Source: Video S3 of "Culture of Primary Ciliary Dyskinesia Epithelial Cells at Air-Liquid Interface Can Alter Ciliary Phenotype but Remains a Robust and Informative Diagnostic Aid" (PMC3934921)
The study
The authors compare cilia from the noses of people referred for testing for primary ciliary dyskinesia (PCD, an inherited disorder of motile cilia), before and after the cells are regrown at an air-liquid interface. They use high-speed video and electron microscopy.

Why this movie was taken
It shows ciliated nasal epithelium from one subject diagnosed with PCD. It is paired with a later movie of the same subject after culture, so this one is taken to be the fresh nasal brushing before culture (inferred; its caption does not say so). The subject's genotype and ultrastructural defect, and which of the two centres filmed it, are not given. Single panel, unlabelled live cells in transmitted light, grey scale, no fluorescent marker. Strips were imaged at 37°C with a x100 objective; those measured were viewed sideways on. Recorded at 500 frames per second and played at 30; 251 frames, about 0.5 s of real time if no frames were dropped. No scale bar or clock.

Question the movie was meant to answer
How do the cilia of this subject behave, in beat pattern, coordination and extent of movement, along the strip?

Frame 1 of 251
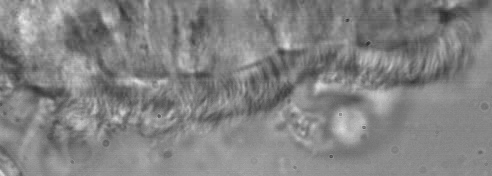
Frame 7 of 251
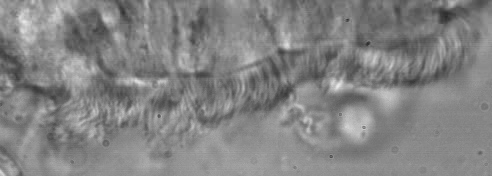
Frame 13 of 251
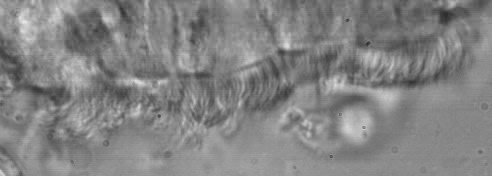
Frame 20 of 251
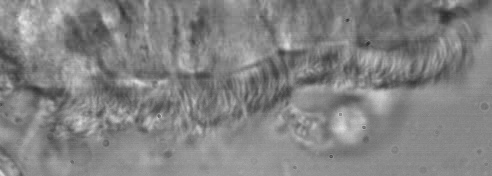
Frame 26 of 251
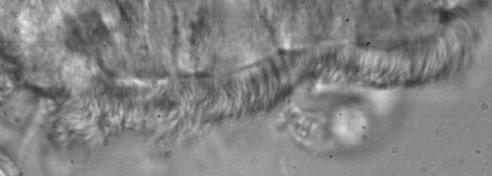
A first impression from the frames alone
The body is driven at the beat rate but advances by nothing, on a relaxation-like waveform. The kymograph shows about ten nearly identical excursions about 25 frames apart. The body stays toward the near end for more than half of each cycle, moves toward the far end gradually and returns abruptly. It comes back to the same place each time. At ciliary scale unequal speed alone gives no transport (established), but the two strokes also look different in shape, so some drift would be expected. Cancelled strokes, an elastic tether or local recirculation could each explain its absence (inference). The trace could serve as a readout of local pumping asymmetry.

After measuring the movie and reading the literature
Debris rocks with the cilia, goes nowhere
In one half-second film of nasal cilia from a person with primary ciliary dyskinesia, one loose round body swings sideways ten times, about 20 times a second, and comes back to the same place each time; why it does not move on cannot be settled from this film.

The cause of the missing transport is untested: no washing, mucolytic, added beads or transporting control is available, and part of the speck evidence goes against my preferred reading.

Cilia move fluid because the two halves of their beat differ in shape, so loose material beside a working edge should rock and creep forward. The first reader saw one rounded body beside PCD cilia that rocked without creeping.

That core is confirmed for one body over ten beats. It swings 10 px at 20 Hz and drifts 0.009 ± 0.033 px per cycle along the strip; an injected drift of 0.1 px per cycle is recovered. Tissue and fixed dust hardly move at 20 Hz.

The waveform claim needs trimming. The swing runs along the epithelium, and the supplied kymograph recorded the body's edge crossing a line. Leftward travel peaks faster in 9 of 9 cycles, by about 1.4 to 1.6 times depending on method, and the body spends 61% of the cycle in the left half; yet 94% of the power is a plain 20 Hz oscillation.

Four specks in the fluid give a partial control. Two on the body's left swing mainly at 20 Hz, close to the body's phase, with no measurable x drift. Shifted-window and synthetic-speck tests show a drift of 0.5 px per cycle would have been seen. Two at the far right are dominated by slower motion, which they share (r = 0.86), and end 3-4 px left of where they began while the body ends in place. They reverse on the way, so steady transport is not shown. The body's stroke asymmetry is also absent from the specks.

The simplest account, at about 45%, is a mostly back-and-forth local flow from the facing ciliary patch, which beats at 20 Hz while cilia further left beat at 24 Hz. A tether, attachment or gel is almost as likely, at 40%: the body is confined from beat to beat. Against passive recoil as the sole cause, return speed peaks mid-stroke while cilia also sweep left. Direct pushing is possible.

It repeats in 0 of 3 other movies. Non-PCD objects in S1 wobble irregularly without advancing, so nothing here is specific to PCD.

The paper reports frequency and scored beat pattern, not debris or flow. Bead tracking beside nasal brushings is established. What is left is one clean trace of a familiar kind.

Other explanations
1. Tether, continuing attachment to the strip, or mucus gel (about 40%, raised after the recheck). For: the body's beat-to-beat position is confined (MSD 0.039, 0.034, 0.040, 0.059 px2 at lags 1, 2, 4, 6), and p283 and p205 plateau too; the far-right pair shifts 3-4 px while the body does not, which leans toward the first reader's tethering test. The end of the leftward return fits an exponential in 9 of 9 cycles (time constant 1.4-2.7 frames), but over 7 points with each cycle's own minimum as floor, so weak. Against: return speed peaks mid-stroke while cilia also move left; no stalk is visible; the far-right pair is remote and does not move steadily.

2. Direct pushing by cilia (about 15%). For: tips reach rows 90-95, next to the body's upper dark rim. The fast-left asymmetry being absent in specks fits a force on the body itself, or simply noisier tracking. Against: specks away from the tips also move at 20 Hz.

3. Stage motion, repeated or spliced frames: rejected.

4. PCD-specific loss of pumping: untested. One PCD strip; S1 non-PCD objects do not advance either.

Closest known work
Nearest: PMC5510807 (opened by keyword), which tracks 4.5 um beads beside nasal brushings in water, treats them as essentially massless at 10 Hz and separates steady from oscillating force. Same: particle as readout of flow beside a brushed edge. Left as new: only one within-beat trace of incidental debris beside one PCD strip.
PMC4518617 (opened): beads beside control edges move 1-150 um/s, faster when closer; not yet applied to PCD. Differs: no steady motion of this body.
PMC9060506 (opened by keyword): elastic mucus strands make microdisks recoil in cystic fibrosis pigs; same tether idea, but over about 2 cm and minutes.
PMC3753302 (opened by keyword): PCD with stiff, hyperkinetic, limited-stroke cilia; no debris readout in the passages read.
PMC13672628 (opened by keyword): surface oscillations in cultures are not purely harmonic; similar non-sinusoidal signal, but transport is present.
PMC6197291 (search opening only): bead on a cilium tip traces asymmetric strokes; not free debris.

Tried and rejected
Vertical kymograph as a waveform: edge-crossing. Stage shake and splices: rejected. p245: locked to a fixed mark. Bottom-right arc (x amplitude 0.57 px) as a held rim: its box contains a fixed dust ring; other rim patches swing 4.3-4.9 px. Effective-stroke direction: undecided, because the ciliary pattern moves faster rightward and the body faster leftward. My earlier 'random wander' of the far-right specks: withdrawn, it is shared. My earlier claim of whole-field jolts in S4: withdrawn; tissue patches shift unequally and match poorly (correlation down to 0.50-0.55) while fixed marks stay still. Micrometre limits on flow: dropped, as there is no scale bar. Searches returned no matching within-beat debris trace in PCD brushings; openly licensed titles and abstracts only.

